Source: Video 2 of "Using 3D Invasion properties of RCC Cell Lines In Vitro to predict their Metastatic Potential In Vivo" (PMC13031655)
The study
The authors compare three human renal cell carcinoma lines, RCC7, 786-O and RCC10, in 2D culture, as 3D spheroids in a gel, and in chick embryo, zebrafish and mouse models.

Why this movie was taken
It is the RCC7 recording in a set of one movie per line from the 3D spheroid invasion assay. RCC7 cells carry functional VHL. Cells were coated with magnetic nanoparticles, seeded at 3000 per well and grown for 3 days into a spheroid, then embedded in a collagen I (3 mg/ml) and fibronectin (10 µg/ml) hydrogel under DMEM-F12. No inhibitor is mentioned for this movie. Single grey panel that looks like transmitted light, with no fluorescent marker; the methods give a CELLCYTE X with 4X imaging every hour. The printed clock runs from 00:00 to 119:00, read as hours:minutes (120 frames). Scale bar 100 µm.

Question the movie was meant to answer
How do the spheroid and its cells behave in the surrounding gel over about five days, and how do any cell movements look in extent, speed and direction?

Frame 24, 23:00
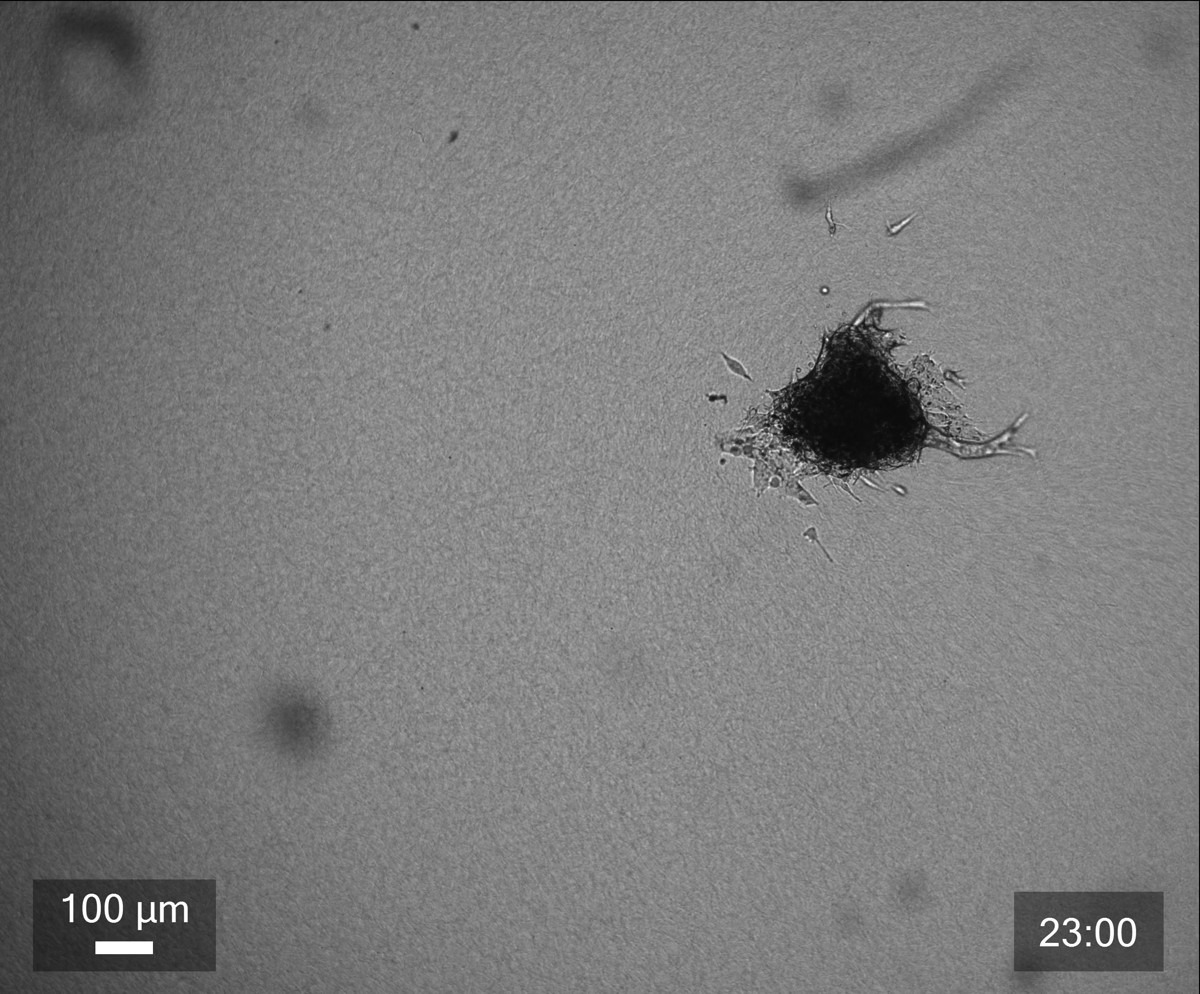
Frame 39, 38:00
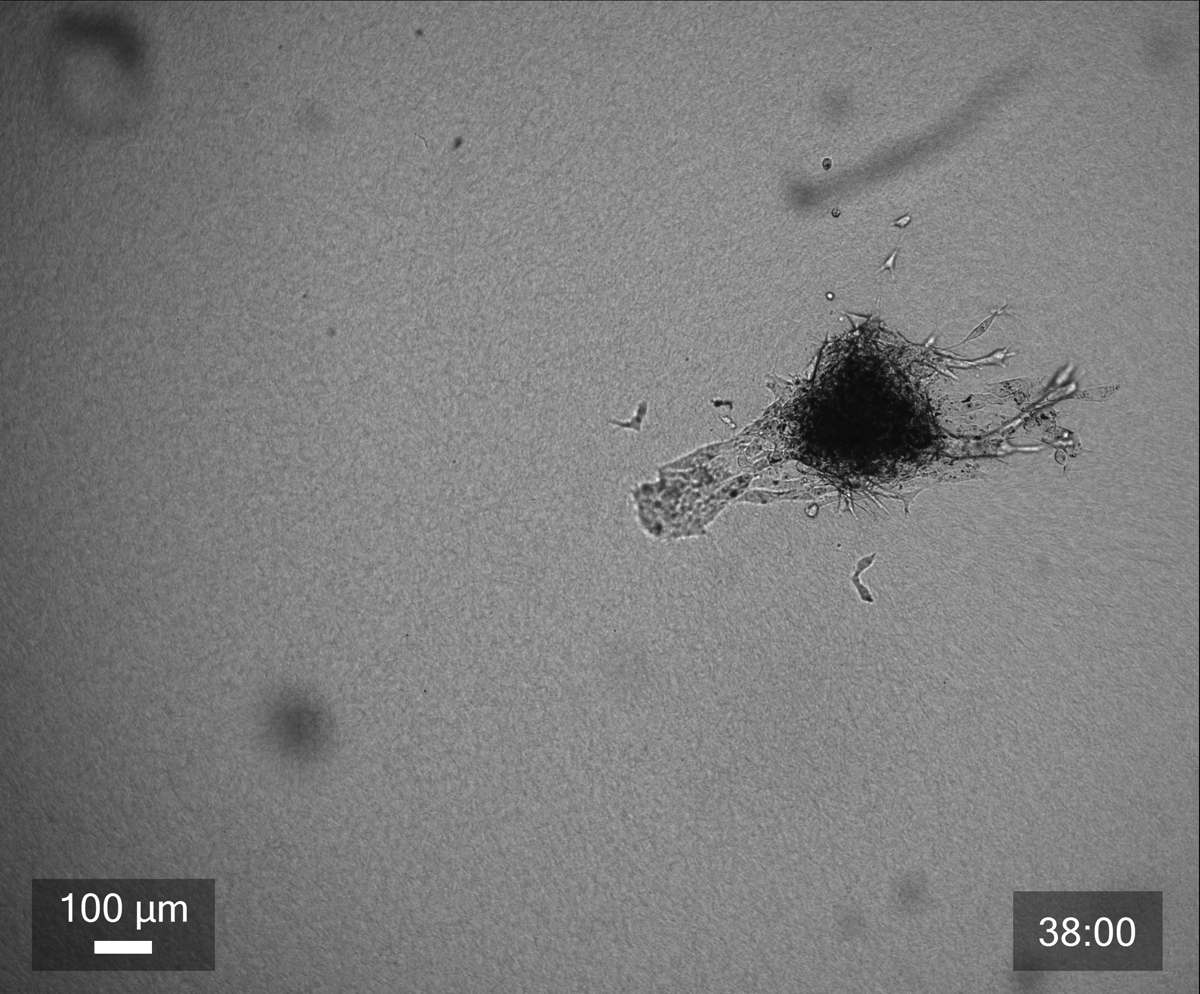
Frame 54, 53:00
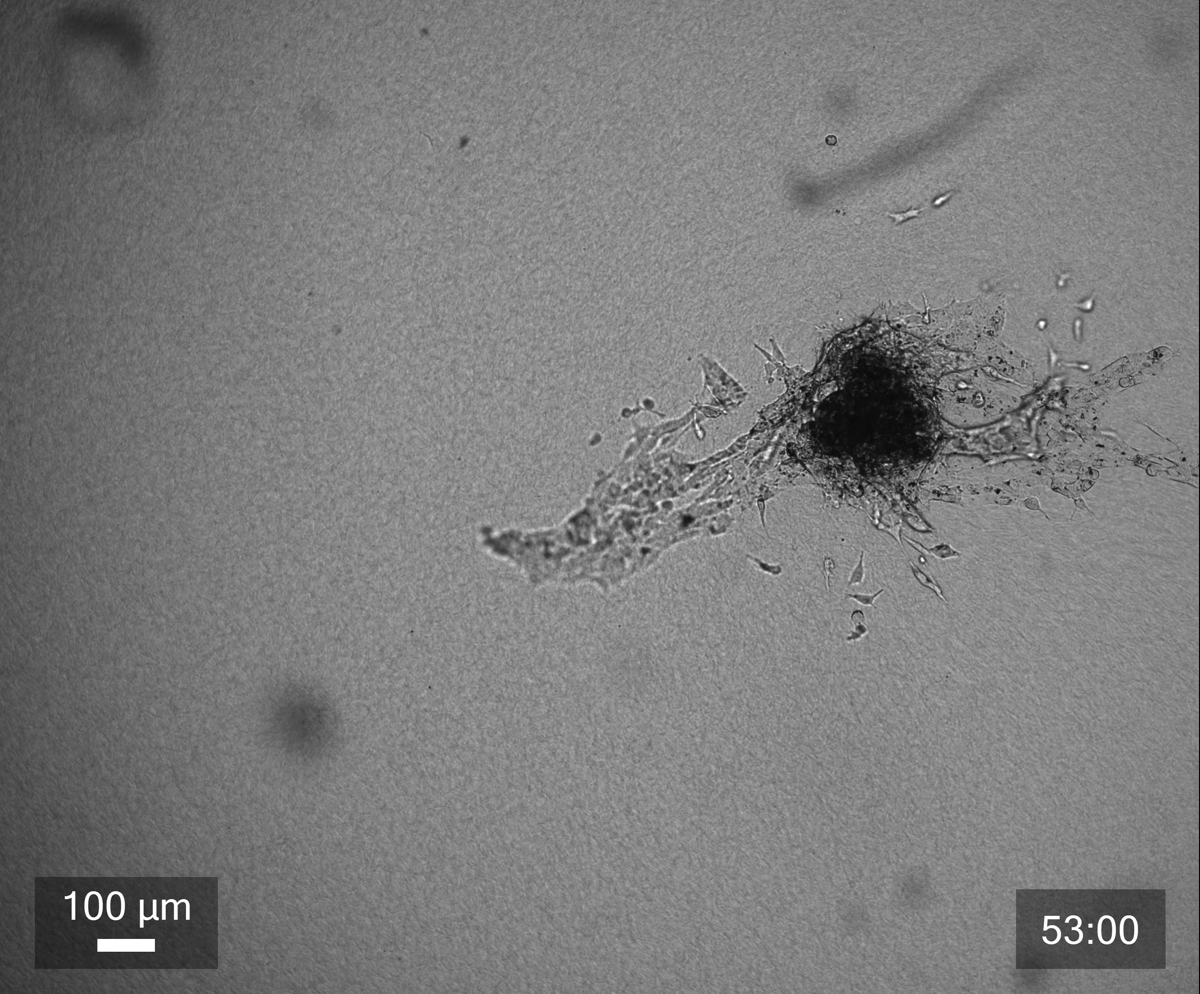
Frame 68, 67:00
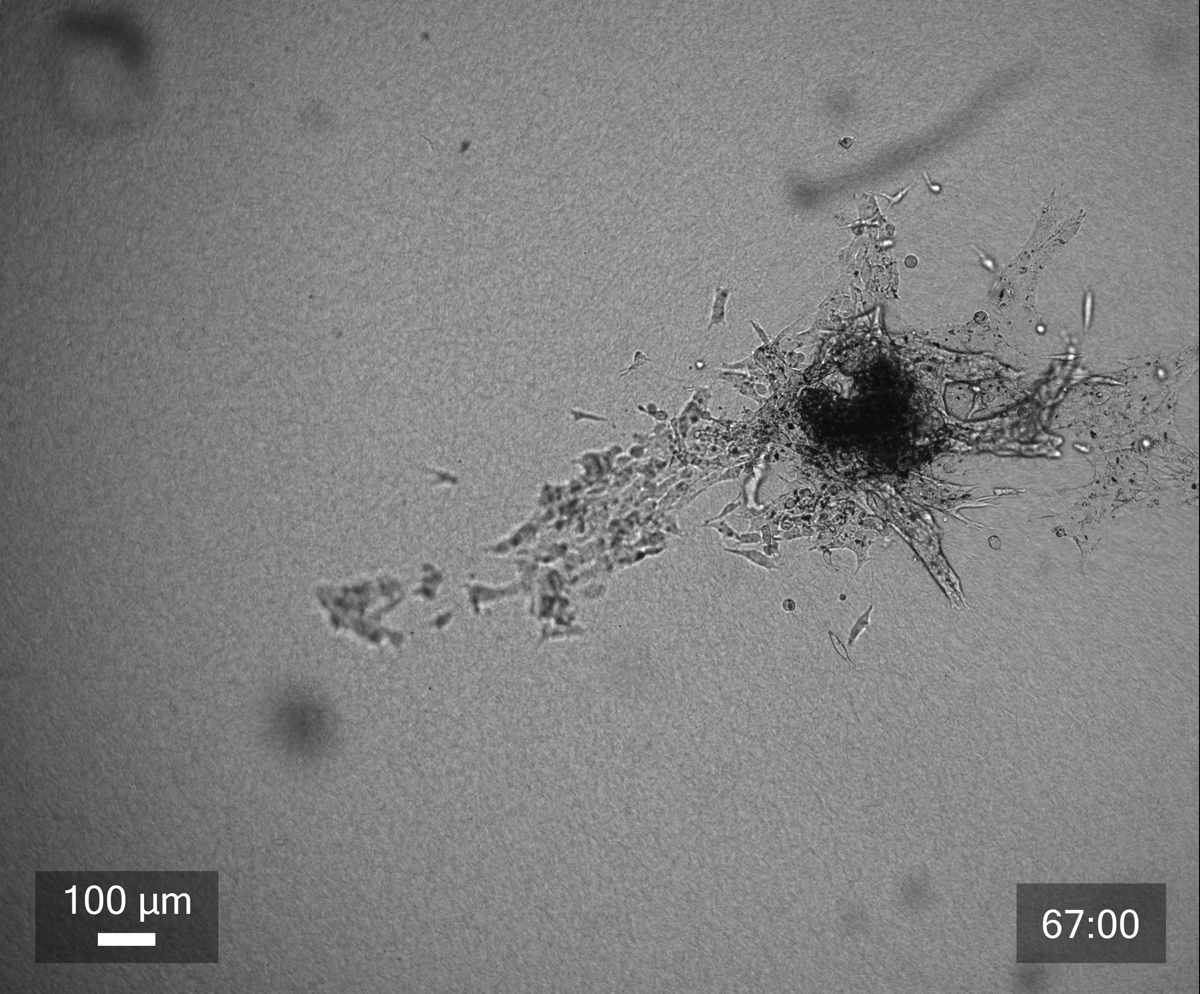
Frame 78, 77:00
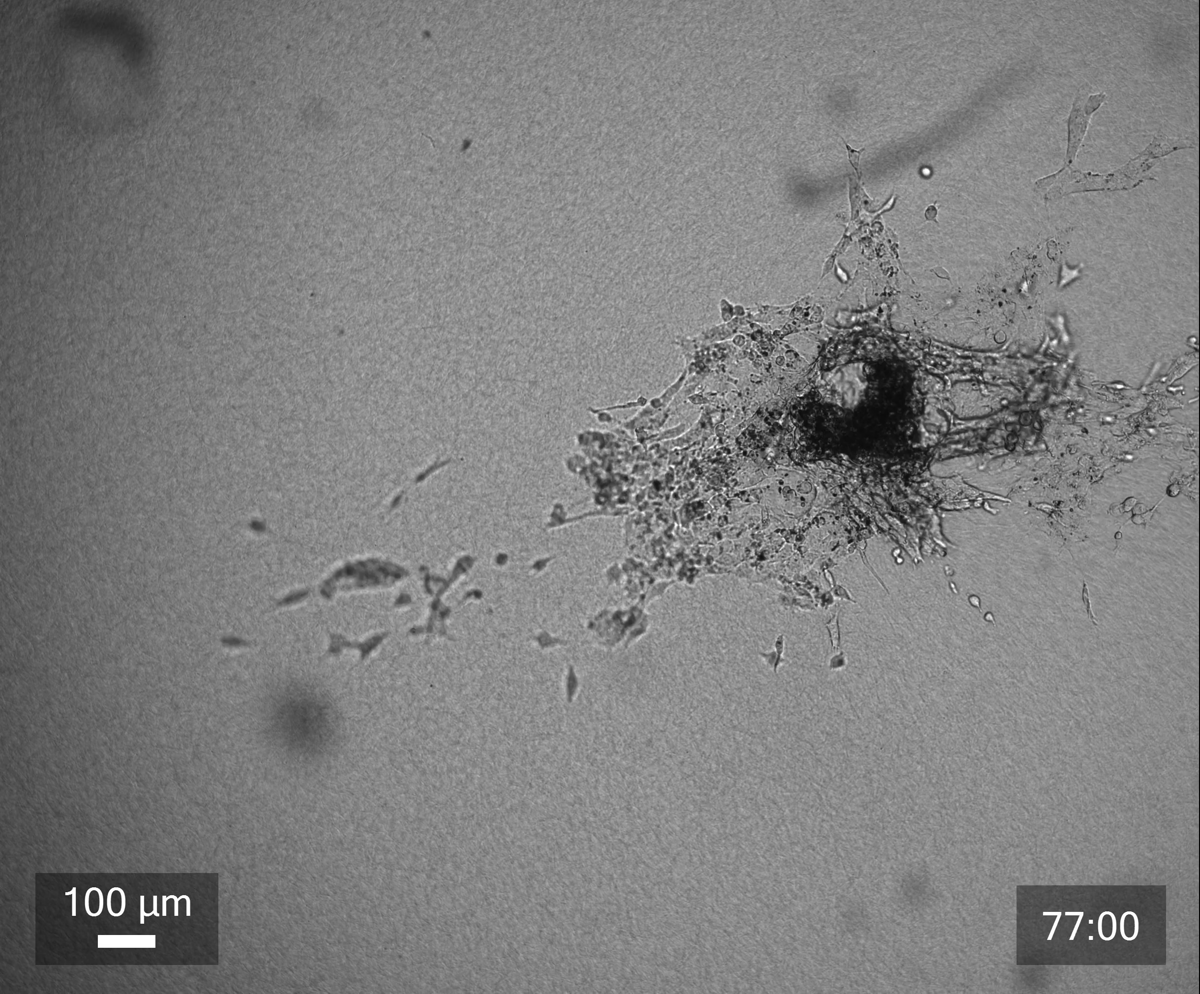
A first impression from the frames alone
Sheet advances in a surge-stall cycle in which tip shape goes with speed. Seen: the tip is narrow and pointed during fast advance (27:00), becomes a blunt lobe crowded with rounded bodies while stalled (37:00-40:00), sharpens again during the next advance (47:00-53:00), pauses until 55:00, surges again, then sheds its leaders by 67:00 and falls back by about 150 µm. Inference: this looks like an inchworm-like cycle, with leaders stretching the sheet, stalling while followers crowd in, and the front re-polarising when enough cells or traction accumulate. The last cycle fails because leader-follower contacts break. A mean speed would hide this, and tip shape might predict an imminent surge. Only two or three cycles are visible, so periodicity is not established.

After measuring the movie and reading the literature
Cancer cell sheet advances in uneven steps
One tongue of kidney cancer cells leaving a spheroid moved out in three fast bursts separated by near stops, its tip broadening in the slow spells and narrowing in the bursts, but one tongue cannot show whether this is a real cycle or simply new fingers sprouting from a blunt edge.

The tests that would decide the cycle are missing or went against it. Detrended comparison between sectors was not run, because the call limit was reached; nuclear tracking and traction are not possible here; the crowding proxy had the wrong sign; and neither of two comparable controls repeated the pattern cleanly.

What is seen comes from one sheet in one spheroid. After registration and segmentation, its tip ran at 26 µm/h from 21 to 27 h, crept at 6 µm/h until 40 h, ran at about 24 µm/h until 51 h, stopped until 54 h, ran at 31 µm/h until 61 h, then slowed to 10 µm/h. The average of 16 µm/h hides this. The tip was narrow late in 3 of 3 bursts and broad by the end of 3 of 3 slow spells. A strong burst followed a broad tip in 2 of 3; after the third the leaders broke off.

The first reader's wording needs narrowing. Shape does not go with speed at the same hour (rho -0.24, not significant), and width shows no link with whole-front speed. A broad tip tends to precede fast motion by about 4 h, but that alone gives p of about 0.065; the combined lag pattern is stronger (p at most 0.005), on three bursts.

The cause is inferred. Sheet area keeps growing in the slow spells, though less than in the bursts, and new tips sprout from a corner of the blunt lobe. A finger outrunning a blunt edge at 25 µm/h must look narrow after two to three hours, so part of the lag is geometry. Rounded bodies are visible in the lobe, but the dark-body fraction was higher before slower motion (rho -0.59). That proxy is crude, because the head drifts out of focus.

Outgrowth on the right and below also grew faster when this tip was fast (rho 0.64 and 0.66). A shared upward trend or a well-wide influence could explain that, and would weaken a local cycle.

In the RCC7 control, width again preceded speed (rho 0.51), but later narrowing was absent and the tracked tip switched strands; the 786-O control showed nothing, with poor tracking.

A leading cluster separates at about 67 h, and the attached edge later lies about 200 µm further back.

The paper reports single-cell pauses and reversals and plots averaged distance, not collective bursts or tip shape. Fingers without predefined leaders are known (PMC5460121). This is a modest further example of intermittent finger formation; a predictive tip-shape cycle is unproven.

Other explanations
(1) Well-wide modulation or shared growth trend (about 20%). For: growth of the right and lower outgrowths follows left-tip speed (rho 0.64 and 0.66; upper 0.30). The needed test, detrended synchrony between sectors, was not run because the call limit was reached, so this rival stands. The Methods describe no medium change during the recording, which does not exclude one.
(2) Inchworm-like crowding and release (about 12%). For: lobe then sprout, with a broad tip followed by a strong burst in 2 of 3. Against: crowding proxy has the opposite sign; no clean repeat; no nuclear or traction data. The proxy is confounded by defocus, so crowding is not excluded.
(3) Movement out of the focal plane changing projected length (about 5%). For: head sharpness ratio falls from about 0.65 to 0.26. Against: gradual, and not tied to the steps.
(4) Segmentation or stage artefact (about 3%). Against: steps are seen by eye and remain after registration.

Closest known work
Nearest opened: PMC5460121 (passages). Lung cancer sheets in a 2D gap assay form fingers without predefined leaders, as active motion competes with adhesion. Same: emergent fingers and tip cells in a cohesive front. Differs: 2D, one rise and fall of mean speed, no repeated link of tip width with later speed in the passages read. Left as new: only the description of three bursts with alternating tip width in one RCC7 spheroid sheet in collagen.
PMC13031655 (source, opened): same spheroids, single-cell pauses and reversals; no front or width measurement.
Abstracts only: PMC9998089, junctions and proteolysis set strand width, no temporal cycle; PMC9184589, detachment of leading clusters in breast cancer, macrophage-driven; PMC12702683, sprouting vessel tips with non-directional and directional phases.
Leader-cell exchange and mechanical waves in monolayers are leads from memory; the searches did not bring up this exact relation, which is weak evidence of absence.

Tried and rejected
Same-hour width-speed link: weak. Width against whole-front speed: none. Focus as driver of steps: none. Stage jumps: corrected. Crowding before bursts: opposite sign. Periodicity: only short persistence. Narrowing after speed in RCC7-CTRL: absent; 786-O-CTRL: no relation, poor tracking. First registration script gave no output. NOT RUN, call limit reached: detrended synchrony between sectors; manual tip tracking in the controls. NOT POSSIBLE in these data: nuclear tracking and traction.

